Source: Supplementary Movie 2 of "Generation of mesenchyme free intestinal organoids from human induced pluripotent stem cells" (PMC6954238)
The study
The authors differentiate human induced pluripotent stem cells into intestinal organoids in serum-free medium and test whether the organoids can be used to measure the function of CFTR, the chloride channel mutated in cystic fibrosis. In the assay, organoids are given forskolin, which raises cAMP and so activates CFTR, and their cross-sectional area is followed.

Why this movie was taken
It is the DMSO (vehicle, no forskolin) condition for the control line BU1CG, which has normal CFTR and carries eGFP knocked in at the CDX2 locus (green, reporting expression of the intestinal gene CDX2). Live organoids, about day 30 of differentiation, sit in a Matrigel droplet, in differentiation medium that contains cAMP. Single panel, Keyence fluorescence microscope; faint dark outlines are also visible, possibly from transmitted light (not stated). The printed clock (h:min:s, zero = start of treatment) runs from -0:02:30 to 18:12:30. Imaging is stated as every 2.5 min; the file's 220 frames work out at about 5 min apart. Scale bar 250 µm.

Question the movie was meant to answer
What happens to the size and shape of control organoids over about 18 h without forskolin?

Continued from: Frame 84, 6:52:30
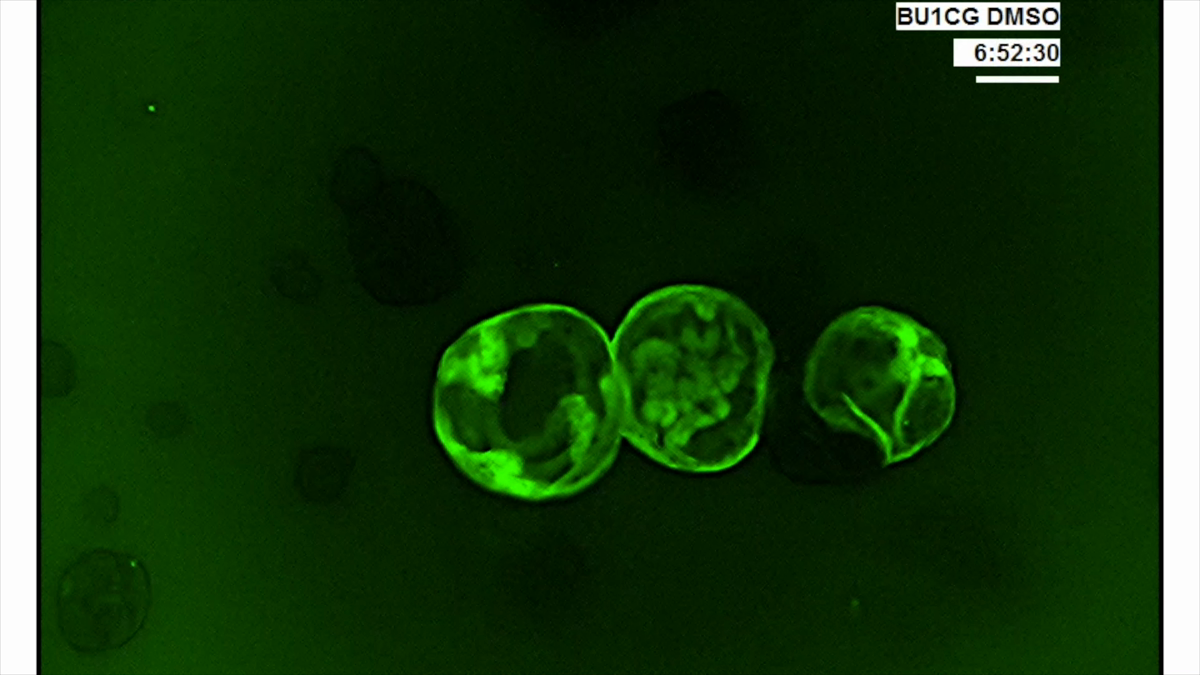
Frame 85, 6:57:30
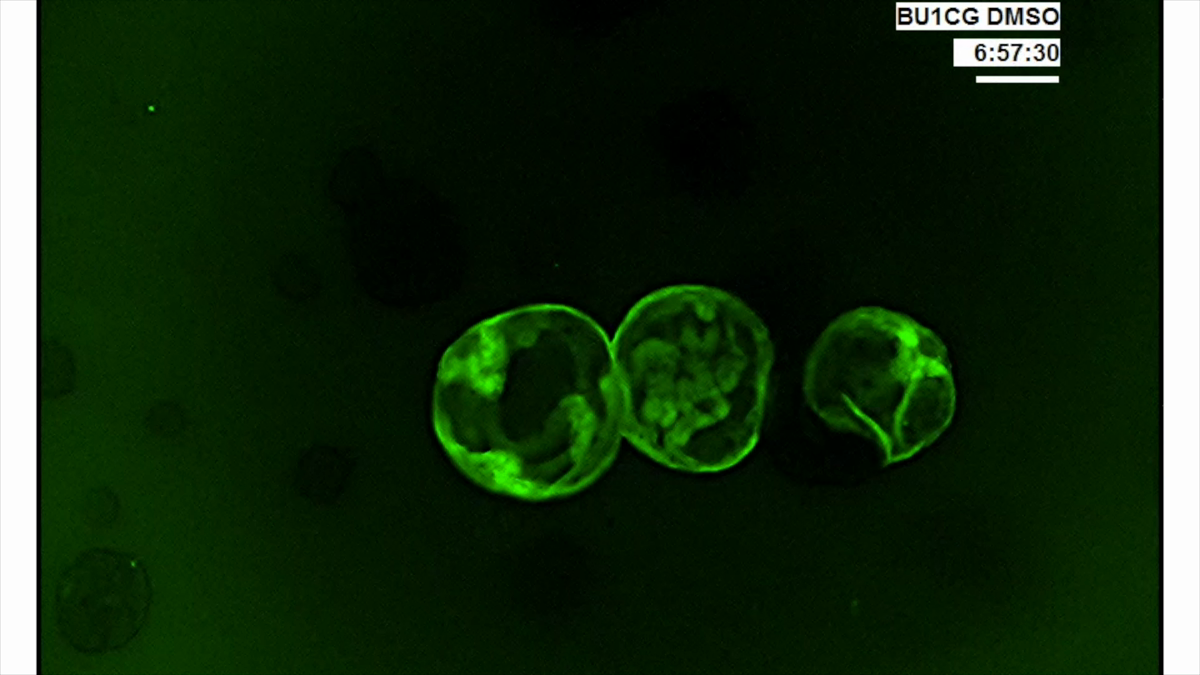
The three CDX2-eGFP-positive organoids show no measurable change in size or shape over these five minutes. At its recent pace, the left one, now roughly 560 µm across, would widen by only about 2 µm, less than can be resolved here, so slow basal secretion may well be continuing. No wall ruptures or collapses, and there is no sudden fluid release. The clumps around the left lumen, the packed interior of the middle organoid, the contact between the two, and the rightmost one's V-shaped crease all stay in place.

The reporter dims in all three organoids together with the cell-free background, as it did near 1:12 and 6:17. This again points to illumination or exposure, and gives no evidence that the cells are losing CDX2 expression.

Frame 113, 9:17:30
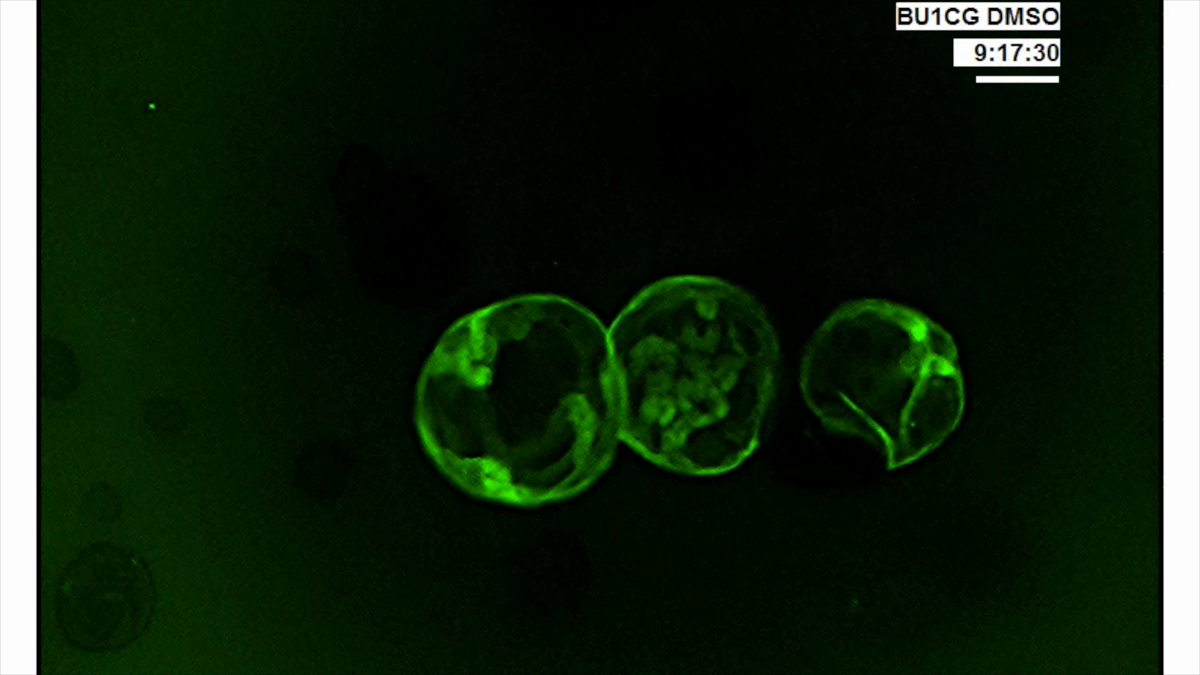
All three CDX2-eGFP-positive organoids keep inflating without forskolin, steadily and without a burst, as expected if basal secretion still outpaces absorption. Over 140 minutes the left one gains roughly 7% across, or about 15% in area, mostly on its free side. The middle and rightmost gain about 6 to 7% across, so filling is now more even among the three. The left sac's expansion still corresponds to roughly 1 µl per cm² per hour, so its secretory drive is probably holding.

The left organoid's upper clump becomes slimmer against the wall as the lumen opens, consistent with tissue unfolding. In the middle one the wall moves outward and its flank concavity becomes shallower, while the inner clumps barely spread. They are therefore probably luminal cells or inward folds, not wall seen face-on, which should spread with the sac. The rightmost keeps its crease despite the added volume, still against the faint neighbour, which probably holds this flank in; a prebent or tethered fold remains possible.

The weakly reporting sphere gains about 4% across, or 8% in area, so it too is filling slowly. A shared osmotic contribution or CFTR activity in low-CDX2 cells could explain that.

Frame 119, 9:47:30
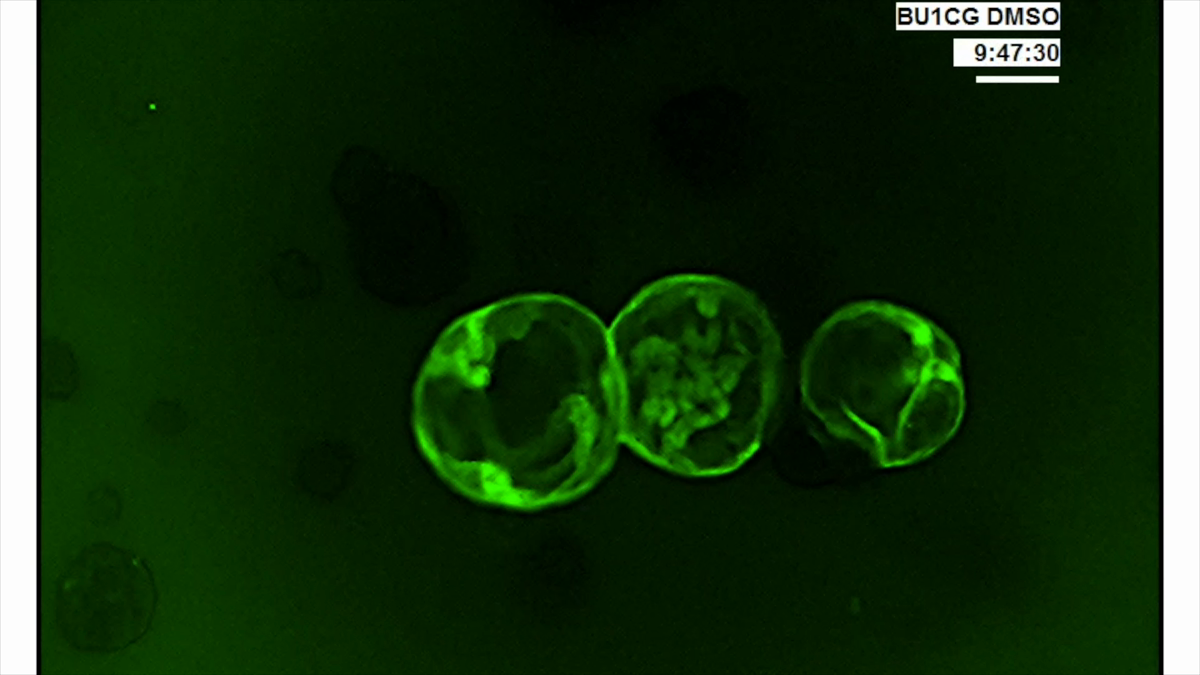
Basal secretion probably continues to fill the left organoid, which gains roughly 2% across in 30 minutes, mainly on its free side and underside, close to its earlier pace. The middle organoid changes by about 1%, near the measurement limit. The left sac's clumps, the middle one's inner mass and the contact between the two stay in place.

The clearest change is in the rightmost organoid, which grows until about 9:27 and then, over ten minutes, draws in slightly. Its top wall and crease tip move toward each other, shortening the sac by about 2 to 3%, while the sharp tip of the V shifts toward the larger lobe and becomes blunter. The sac probably lost a little fluid and relaxed its fold, a smaller version of its dip near 4:00, although local contraction or slight rotation through the focal plane could look the same. The left sac kept growing meanwhile, so this is a local event and not a loss of the shared drive.

The reporter and cell-free background brighten together, so CDX2 expression need not have changed.

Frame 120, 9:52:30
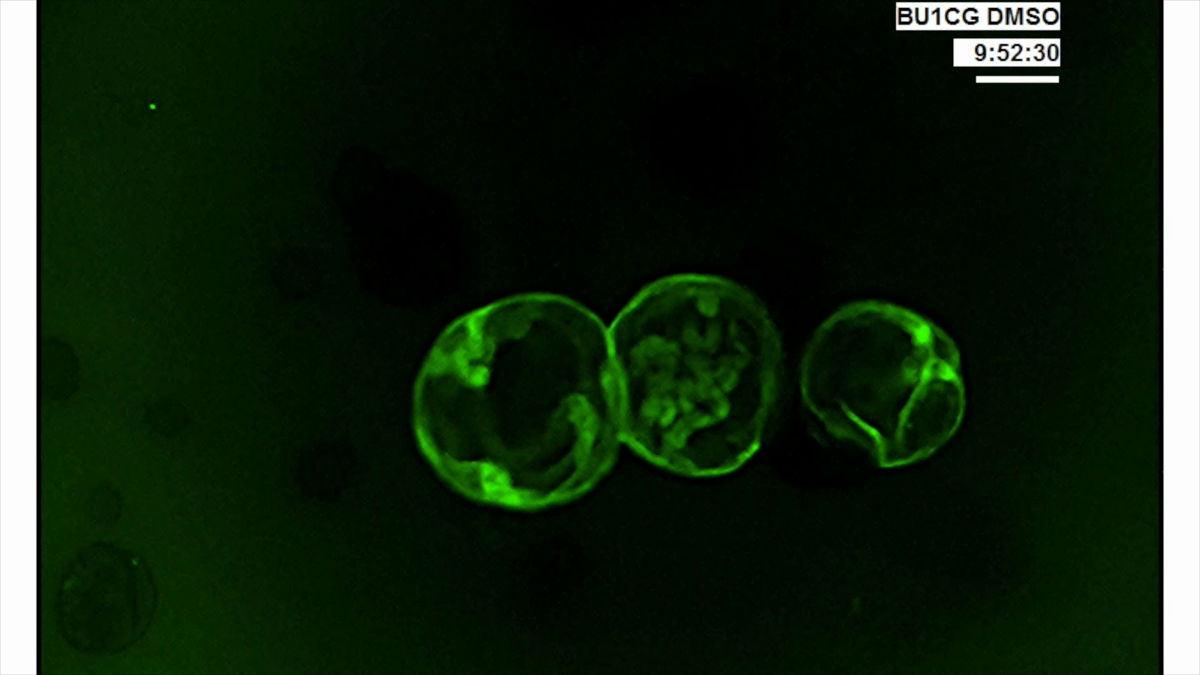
The three CDX2-eGFP-positive organoids hold their size and shape over these five minutes, so there is no sudden secretion or large leak. The left one's recent pace would add well under 1% to its width, so slow basal filling could continue unmeasured. Its clumps, the middle organoid's inner mass and the contact between the two stay in place.

In the rightmost organoid, the blunted crease neither opens further nor springs back, so the change near 9:30 was a short event that has stopped. If fluid was lost, the wall has apparently resealed, since the sac shrinks no further. Five minutes is too short to see secretion refill it or to separate this from local contraction or slight rotation.

The reporter dims along with the cell-free background, as in the earlier fluctuations, so this says nothing about CDX2 expression.

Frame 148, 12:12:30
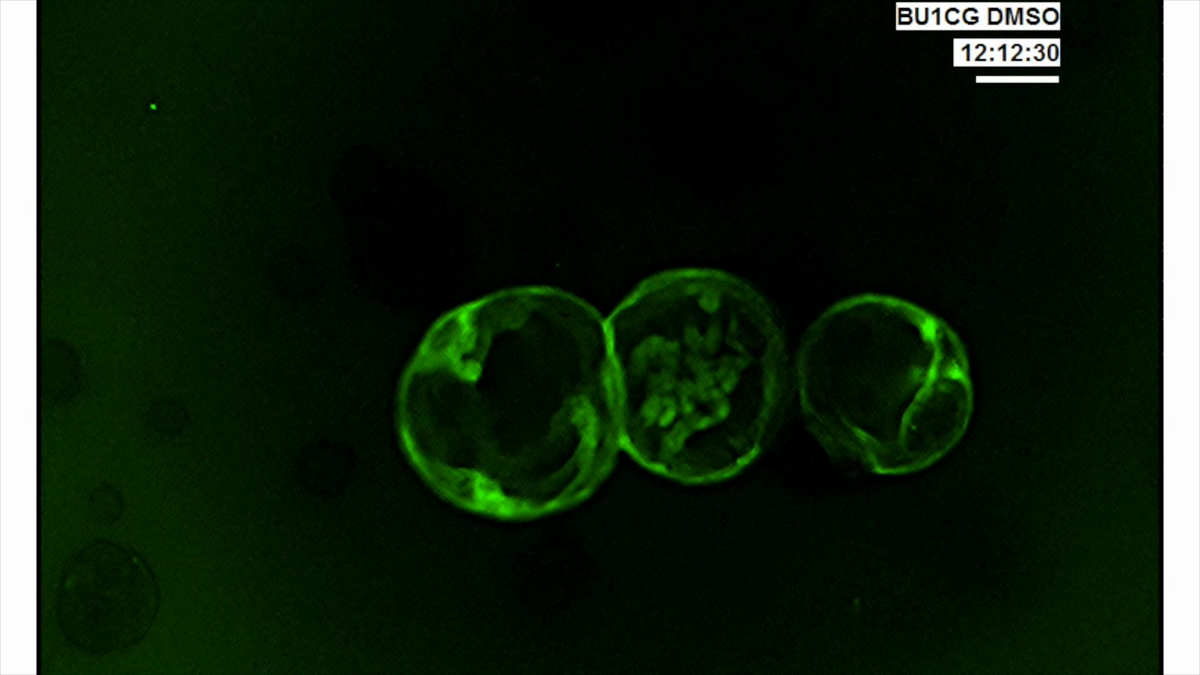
Basal secretion still exceeds absorption in all three CDX2-eGFP-positive organoids. Over 140 minutes the left one gains roughly 7% across, about 15% in area, the middle one about 7% across and the rightmost about 8 to 9%. The left sac's pace is still close to 1 µl per cm² per hour, so its drive is not visibly fading.

The rightmost organoid's crease remains pointed until about 11:27, then a faint sheet of wall bulges past it within about five to ten minutes and covers part of the faint neighbour that filled the hollow. The sac's other edges do not jump, so this flank probably slipped over or under the neighbour under rising lumen pressure. A slight tilt through the focal plane could add to it. The lower outline is now flattened with a doubled edge; a fainter limb of the V and the inner partition by the smaller lobe persist.

The middle organoid's inner mass barely spreads as its wall moves outward, again favouring luminal cells or infolds. The left sac's clumps separate with its wall, so they are probably attached. The weakly reporting sphere gains about 3%, far less than the bright sacs, so bulk osmosis alone is an unlikely cause.

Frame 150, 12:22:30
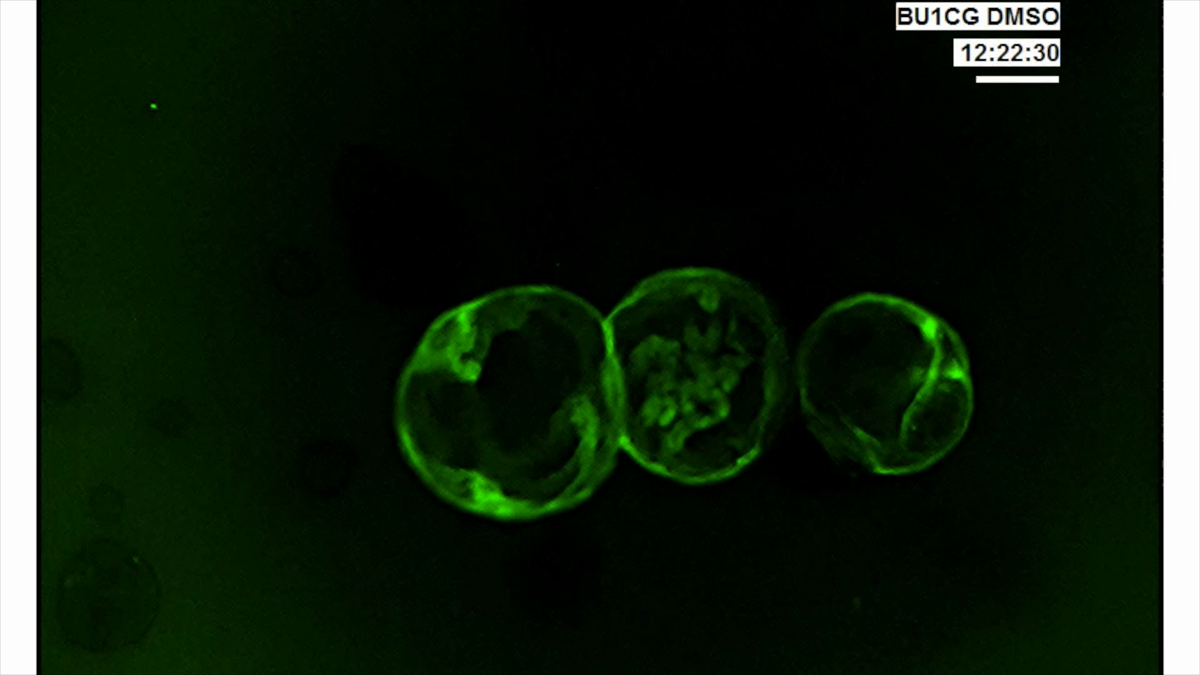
The three CDX2-eGFP-positive organoids hold their size and shape over these ten minutes, with no sign of a secretory burst or a collapsing leak. At its recent pace the left one, now roughly 700 µm across, would widen by only about 4 µm, too little to resolve here, so slow basal secretion could well be continuing.

In the rightmost organoid, the flank that pushed past its faint neighbour stays out and does not buckle back inward. This fits a wall held out by lumen fluid, although ten minutes cannot exclude a slow rotation or a later refolding. The partition beside its smaller lobe also persists, so the fluid has not merged the two spaces in this plane.

The left sac's clumps, the middle one's inner mass and the contact between the two keep their places. The slight dimming is shared with the cell-free background and gives no evidence of falling CDX2 expression.

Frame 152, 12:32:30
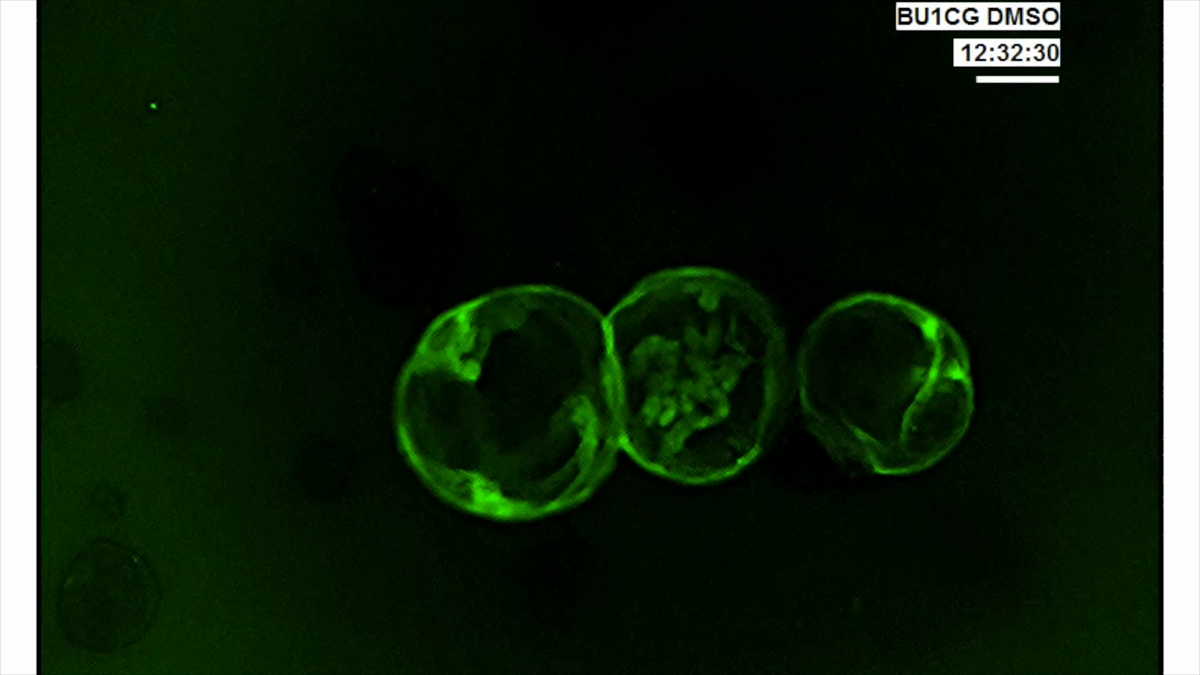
The three CDX2-eGFP-positive organoids show no measurable change in size or shape over these ten minutes, so there was neither a burst of secretion nor a leak large enough to deflate a sac. Slow basal filling could still be continuing, since the left organoid's recent pace would add only about 0.6% to its width. Its clumps, the middle organoid's inner mass and the contact between the two stay in place.

The rightmost organoid's former crease does not re-form, and the inner partition beside its smaller lobe persists, so lumen fluid is probably still holding the wall out. This flank remains somewhat flattened with a blurred, doubled edge where it meets the faint neighbour; some folded wall may remain there, or the wall may slope through the focal plane.

The reporter and cell-free background brighten briefly and dim again together, which gives no evidence of changing CDX2 expression.

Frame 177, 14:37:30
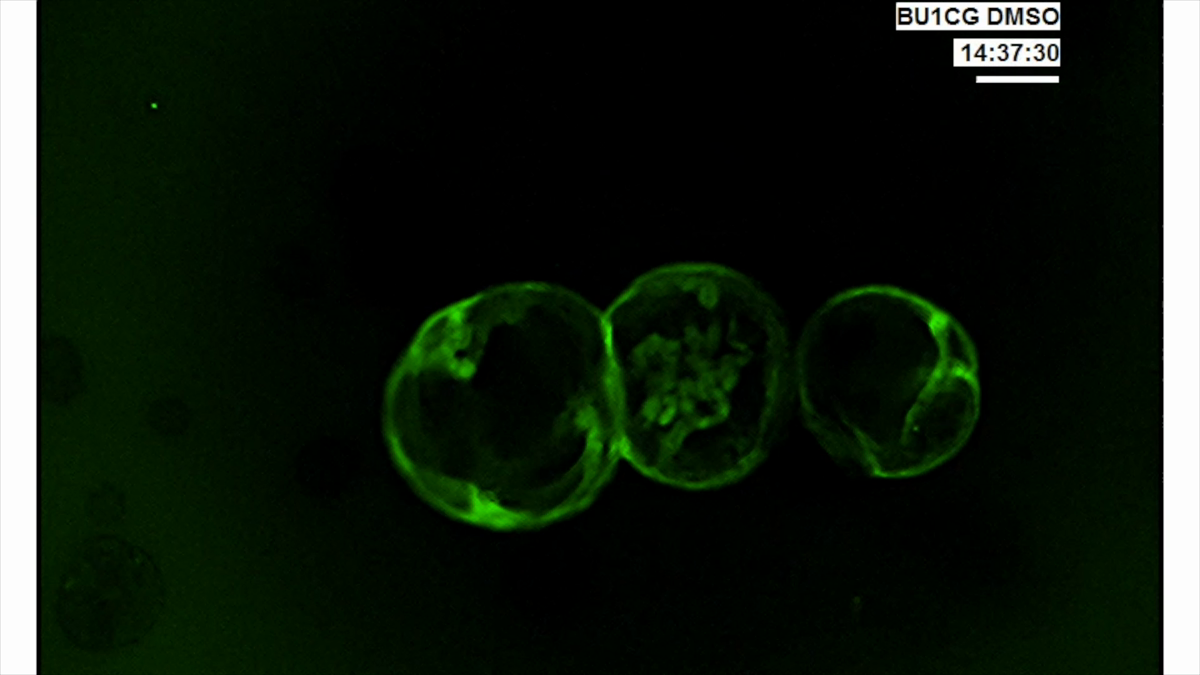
All three CDX2-eGFP-positive organoids keep inflating gradually, so basal secretion probably still outpaces absorption more than 14 hours after vehicle. Over 125 minutes the left one gains roughly 5% across, about a tenth in area, and the others about 3 to 5% across. The left sac's expansion corresponds to about 0.8 µl per cm² per hour, slightly below the earlier figure. Weaker drive, more leak or absorption as pressure rises, or a stiffening wall could slow it, but the difference is close to measurement error.

The left sac still expands mainly at its free side and underside while its contact with the middle organoid stays nearly fixed. Its clumps follow the wall, and the lower one flattens slightly, again suggesting attached tissue being stretched. The middle one's inner mass barely spreads as its wall moves outward. The rightmost organoid enlarges yet keeps its inner partition and flattened, doubled lower flank, so filling has not fully unfolded this wall.

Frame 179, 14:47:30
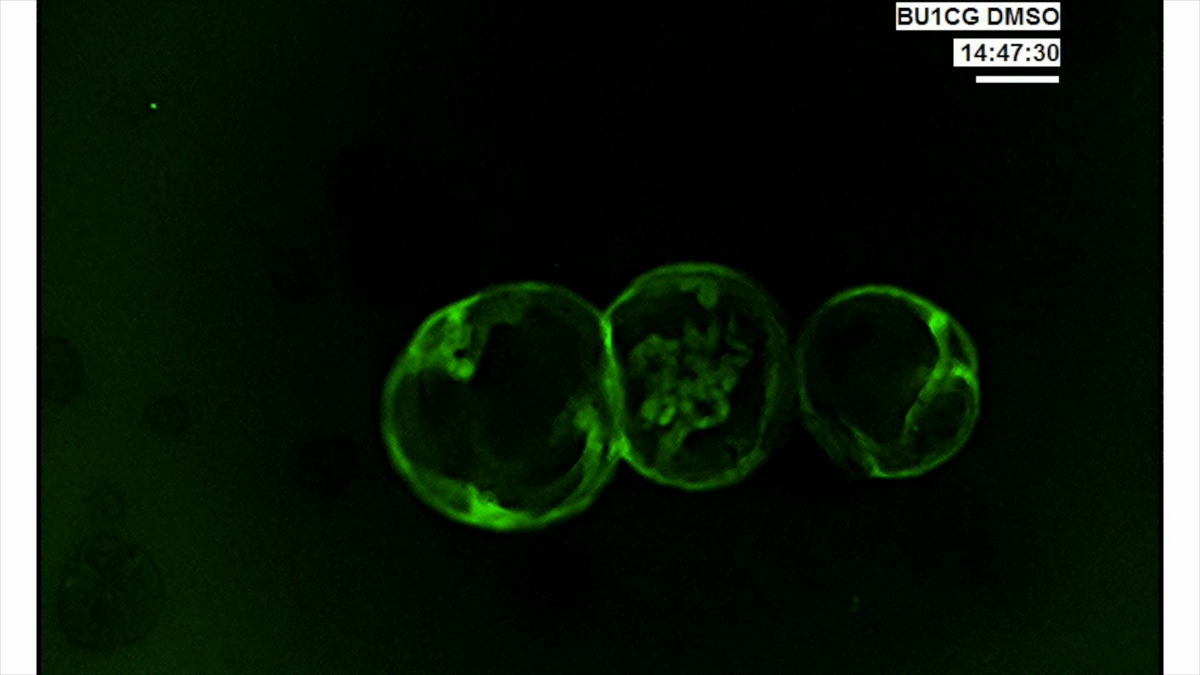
The three CDX2-eGFP-positive organoids show no measurable change in size or shape over these ten minutes, so there is no burst of secretion or deflating leak. At the recent pace the left one, now roughly 720 µm across, would widen by only about 3 µm, less than can be resolved here. Slow basal filling may therefore be continuing, and this interval cannot show whether the possible slowing noted at 14:37 is real.

The left sac's clumps, its contact with the middle organoid, and the rightmost one's inner partition and flattened lower flank all hold their places. Individual lobes in the middle organoid's inner mass also keep their positions relative to one another, so these cells are probably joined together or held in mucus or debris, not drifting separately.

The reporter brightens and dims again together with the cell-free background, so CDX2 expression shows no detectable change.

